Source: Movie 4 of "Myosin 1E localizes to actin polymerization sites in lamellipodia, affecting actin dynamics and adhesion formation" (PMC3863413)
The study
The authors express fluorescently tagged Myosin 1 proteins in cultured mouse embryonic fibroblasts (RPTPα+/+) and film the cells on fibronectin-coated glass, to ask how these membrane-binding motor proteins behave in lamellipodia, the thin actin-rich sheets at the cell edge.

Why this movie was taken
It is one of a set in which Myosin 1E is filmed together with a second protein linked to adhesion or actin assembly. Here the cell co-expresses mApple-Myosin 1E (red, left panel, labelled Myo1E) and GFP-FHOD1, a formin that polymerizes actin (green, middle panel, labelled FHOD); the right panel is the merge, where overlap looks yellow to orange. The view is part of a spreading lamellipodium, imaged by TIRF, which shows only the layer close to the glass. Frames are 2 s apart; the printed clock runs from 0 to 158 s. Scale bar 5 µm.

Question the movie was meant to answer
Where are Myosin 1E and FHOD1 in the lamellipodium as the cell spreads, how do their signals compare in position, and how does each change over time?

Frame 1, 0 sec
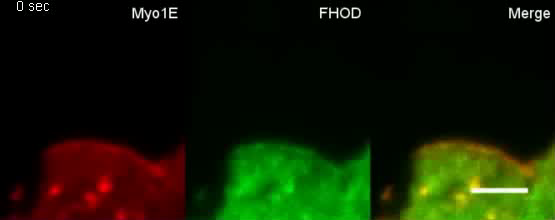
A fibroblast settling on fibronectin spreads by pushing out a lamellipodium, in which actin filaments grow against the plasma membrane while integrins beneath grip the matrix. Myosin 1E is a single-headed motor: its head binds actin, its tail binds acidic membrane lipids, and an SH3 domain at the tail end docks partner proteins, so it can link membrane to actin at the advancing edge. FHOD1 is a formin acting on unbranched filaments, and in other work on spreading cells it is recruited to young integrin adhesions. Filming both asks whether they share one site or occupy successive zones as the edge moves.

At the start, the two already differ. Myosin 1E lines the convex margin as a thin rim, strongest near the notch beside the neighbouring lobe, and also gathers in a few bright spots about 4 µm behind it. FHOD1 fills the lobe in a mottled pattern without a matching rim, so Myosin 1E dominates the outermost edge in the merge. Some spots also contain FHOD1. They could be endocytic sites, where Myosin 1E is known to work, or adhesion-related clusters; this frame cannot decide. FHOD1's broad signal probably includes much unbound protein. Whether this edge is advancing cannot yet be judged.

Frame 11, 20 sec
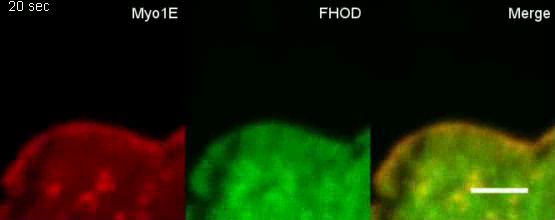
The lamellipodium is advancing, which settles the earlier doubt: the lobe's crest moves outward about 1.5 µm in 20 s (roughly 4–5 µm/min), fairly steadily, presumably driven by actin assembly against the membrane. Myosin 1E keeps pace as a rim at the moving edge, so it is either carried forward or, more likely, continually rebinds there.

The lobe also gains a flank. A patch that looked isolated beside it becomes joined to it by a Myosin 1E-rich arc from about 10 s, leaving a dark strip behind that partly fills by 20 s. Because TIRF sees only membrane near the glass, the new edge probably touched down first, with the sheet behind it arched above the surface. FHOD1 also enters this arc, but weakly.

FHOD1 now forms a dimmer, smoother zone behind the front, with its brighter mottling deeper. The Myosin 1E spots stay nearly in place and dim as the edge moves away, so they are not travelling with it.

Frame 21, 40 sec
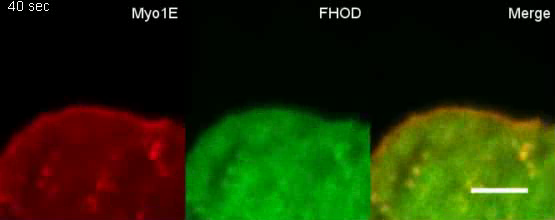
The lamellipodium evens out its front as the notch between the two lobes fills. The notch edge advances about 2 µm in 20 s, while the crest gains about 1.4 µm, close to its earlier speed. Myosin 1E stays at the outermost membrane throughout, again ahead of FHOD1's broad signal.

As the notch fills, Myosin 1E trails back from it by about 26 s, then resolves into a cluster that stays near the notch's former position. The cluster brightens up to 40 s, so it is probably recruiting protein rather than just being left behind, although membrane settling closer to the glass would also brighten it in TIRF. FHOD1 is enriched there by the end. Smaller shared spots appear beside the dark strip at the other flank. Both sites lie where sheets of the edge joined, so folded membrane, endocytosis or new adhesion could explain them.

The older central Myosin 1E spots keep fading, and FHOD1's deep mottling becomes more even.

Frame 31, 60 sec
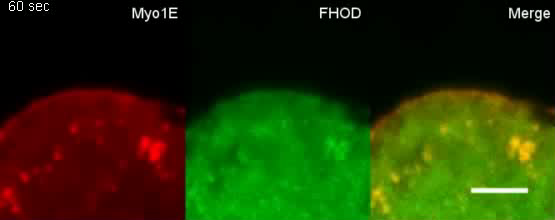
The lamellipodium keeps advancing, its crest gaining another 1.5 µm or so, while Myosin 1E assembles a row of spots behind it. The flank spots persist, then fainter ones nearer the crest emerge from about 54 s and are distinct by 60 s, forming an arc roughly parallel to the margin. Those near the crest sit about 3–4 µm behind the edge, on ground it crossed some 40 s earlier, so Myosin 1E probably gathers there anew rather than being shed by the rim. No sheets joined there, which weakens folded membrane as a general explanation. Periodic adhesion formation would fit, but without an adhesion marker endocytosis remains possible.

The cluster at the former notch stays put and enlarges. FHOD1 strengthens there in step with Myosin 1E, both near their maximum by 56–60 s, so the formin shows no delay at this site. In the newest crest spots, where Myosin 1E is itself still faint, FHOD1 hardly stands out from its high background.

Beside that cluster, the edge loses its sharp rim by 60 s, perhaps by lifting from the glass or retracting.

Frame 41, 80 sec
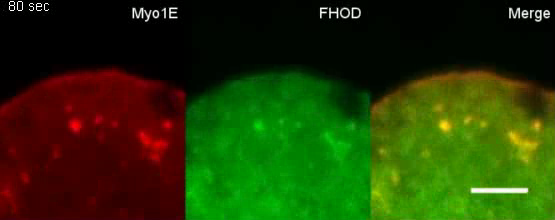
Myosin 1E sites visibly gain FHOD1 as they strengthen. The brightest spot behind the crest grows without moving, and both proteins build up there almost in parallel to a shared peak near 74–76 s; FHOD1 becomes distinct only from about 66 s, partly because its background is high, so any delay is a few seconds at most. The smaller neighbours show FHOD1 by 76–80 s, while a new Myosin 1E spot, visible from 76 s about 3 µm behind the edge, still has little. Joint recruitment therefore fits at least as well as succession. Growth over 20 s is long for single clathrin events, since in human stem cells Myosin 1E stays at a clathrin site for only about 8 s (PMC12956820). Adhesion-related assemblies become the likelier guess.

The crest gains about 1.6 µm, still led by Myosin 1E, so the stationary spots fall further behind. The older flank spots dim by nearly half without vanishing, suggesting partial turnover, while the former-notch cluster becomes branched, with FHOD1 matching its shape.

Beside that cluster, a Myosin 1E rim reappears by 74–80 s beyond a dark pocket, which favours membrane arched off the glass over lasting retraction.

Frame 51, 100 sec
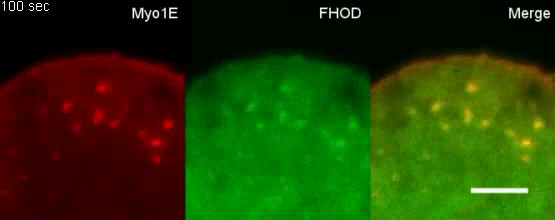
Behind a still-advancing front (crest gain about 1.4 µm), the cell renews its Myosin 1E sites: a new one forms while older ones decline. The new site, absent at 86 s and visible by 90 s, lies 2–3 µm behind the edge, on ground crossed roughly 30 s earlier, and is distinct by 100 s. The arc's formerly brightest site falls to about a third of its peak Myosin 1E, and FHOD1 falls with it; its strong phase lasted only about 30 s, but a dim remnant of both stays in place. The pair is therefore probably released together rather than one protein replacing the other.

FHOD1 is already faintly present when the new site appears, then strengthens with Myosin 1E, which again fits joint recruitment. Another arc site brightens and lengthens toward the edge, with FHOD1 following its shape, perhaps a focus aligned with traction, or two merging.

The former-notch cluster breaks into separate foci as both of its proteins decline. The nearby dark pocket partly fills in both signals, consistent with the sheet settling onto the glass.

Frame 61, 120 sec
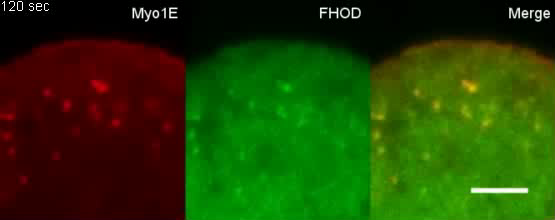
The cell shifts its Myosin 1E sites forward and along the flank while older ones disassemble, as the crest gains another 1.3 µm or so. The site nearest the crest recruits Myosin 1E and FHOD1 almost together, both strengthening by 106 s. It stays put, now more than 4 µm behind the edge. From 116 s Myosin 1E extends obliquely edgeward from it, while FHOD1 remains mostly compact, so a second focus is probably starting alongside rather than the first sliding.

On the flank away from the former notch, Myosin 1E sites appear from about 106 s and become a group by 120 s, with FHOD1 in several. Another new spot nearer the arc has little FHOD1.

The former-notch cluster loses nearly all of both proteins by 116–120 s, some 90 s after it formed. FHOD1 drops into its own background slightly sooner, but relative to their peaks the two decline side by side, so the formin does not leave first. A focus just beyond the cluster, present for about a minute, dims to roughly a third of its peak without disappearing, so lifetimes differ between neighbouring sites. The neighbouring dark pocket largely fills, supporting settling onto the glass.

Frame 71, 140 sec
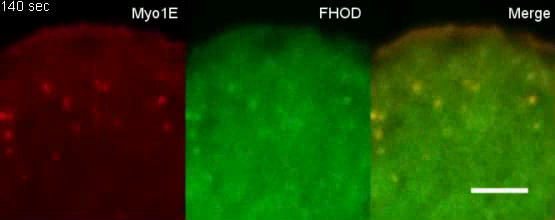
The cell advances its crest another 1.3 µm or so while the centre of the arc disassembles and other sites persist or renew. The prominent site near the crest loses both proteins almost in step, each down to half its peak by about 130 s; Myosin 1E is fragmented by 140 s and outlasts visible FHOD1 by only a few seconds, a gap that FHOD1's high background could produce. Loss together suggests that the whole assembly comes apart. Two deeper sites almost empty. Elsewhere, spots hold or brighten, so bleaching alone cannot explain the loss.

The newer spot beside the arc, poor in FHOD1 at 120 s, shows it clearly by 126 s. Near the former notch, diffuse Myosin 1E gives way to a compact focus by 134 s that brightens with FHOD1. Local, independently timed assembly fits young adhesions or endocytic sites; neither is identified here.

From about 130 s both proteins dim just behind the crest while Myosin 1E keeps its rim. The sheet is probably arching off the glass again, although local depletion is possible without a membrane marker.

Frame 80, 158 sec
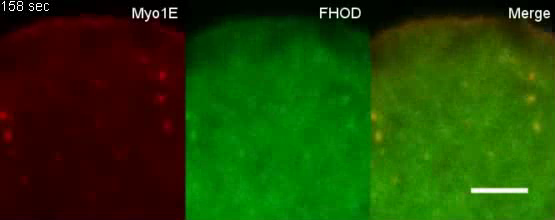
The cell slows at its crest while the flanks catch up, so the front flattens: the crest gains only about 0.7 µm in 18 s, but both flanks about 1.1 µm. Myosin 1E keeps a thin rim. It is dimmer in absolute terms, but so is the whole sheet, and the rim still exceeds the sheet behind it by about as much as early in spreading, so bleaching probably explains the dimming better than loss from the edge. FHOD1 has no rim and is dim in a wider band behind the front, which still suggests a sheet arched off the glass.

The central arc disassembles. One Myosin 1E site is largely gone by 144 s and the prominent site beside the arc is lost between 144 and 150 s, while the fragmented site fades slowly. FHOD1 contrast fades over the same period, without clearly leaving first. Sites persist on both flanks, including one near the former notch now more than 100 s old, while closer to the edge a new Myosin 1E focus strengthens by 152 s, with little FHOD1.

Overall, the movie shows two Myosin 1E pools: a rim largely without FHOD1, and stationary foci, some lasting about half a minute and others beyond 100 s, that FHOD1 often joins and leaves in step. Whether those foci are adhesions remains unproven.

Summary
The fibroblast spreads over fibronectin by pushing its lamellipodium forward, presumably through actin assembly against the membrane. The crest advances about 11 µm in 158 s, at roughly 4.6 µm/min until 80 s, about 4.2 µm/min until 140 s, then only about 2 µm/min while the flanks catch up. Myosin 1E, which can link actin to membrane lipids, stays at the moving margin throughout. Its whole signal dims, probably by bleaching, but the rim still stands out from the sheet at the end. FHOD1 fills the sheet behind without a matching rim.

The early Myosin 1E spots fade as the edge leaves them. As the notch between two lobes fills, a Myosin 1E cluster forms there (26–40 s) and FHOD1 strengthens with it to about 60 s. From 54 s Myosin 1E assembles further foci a few micrometres behind the front, and FHOD1 joins many of them. These foci stay put as the edge moves on, then many disassemble while others form. After 120 s the central foci largely empty, leaving mainly flank sites at 158 s, some present for over 100 s.

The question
The movie answers most of it. Location is clear: Myosin 1E occupies both the leading margin and stationary foci, whereas FHOD1 is broad and lacks a rim (0, 40, 80, 120 s). The two overlap in many foci, best seen at 80 and 120 s, but Myosin 1E-rich spots with little FHOD1 show the overlap is incomplete.

Over time, the Myosin 1E rim follows the edge. In the best-resolved foci, scaled to their own peaks, Myosin 1E and FHOD1 rise and fall nearly together (brightest arc site, former-notch cluster, crest site). FHOD1 looks later to arrive or earlier to leave mainly because its background is high, although a few weaker foci gain it some seconds after Myosin 1E. The movie cannot identify the foci. In companion movies from the same study, comparable Myosin 1E foci coincide with β3 integrin but not visibly with paxillin, which favours early integrin clusters over mature adhesions.

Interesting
First, Myosin 1E and FHOD1 build up and disperse in parallel at the former-notch cluster (26–120 s) and the crest site (88–144 s), which suggests one assembly rather than a handover from motor to formin. My confidence is moderate, because video compression and FHOD1's background could hide lags of a few seconds. Background-corrected traces at many foci, then acute FHOD1 inhibition, would test it.

Second, Myosin 1E foci repeatedly appear on ground the edge crossed about 30–40 s earlier, with strong phases from roughly 30 s to more than 100 s. New assembly is fairly certain, identity is not. In human stem cells Myosin 1E stays at a clathrin site for only about 8 s (PMC12956820), so single endocytic events fit poorly, and young integrin clusters are likelier. Co-imaging β3 integrin, FHOD1 and clathrin together would help separate these.

Third, dark pockets appear behind the edge and refill in both signals (60–120 s), with another dim band from 130 s. The sheet may touch down at its margin while arching behind. I am moderately confident, though local protein depletion is possible. A membrane dye in TIRF with interference reflection would distinguish these.

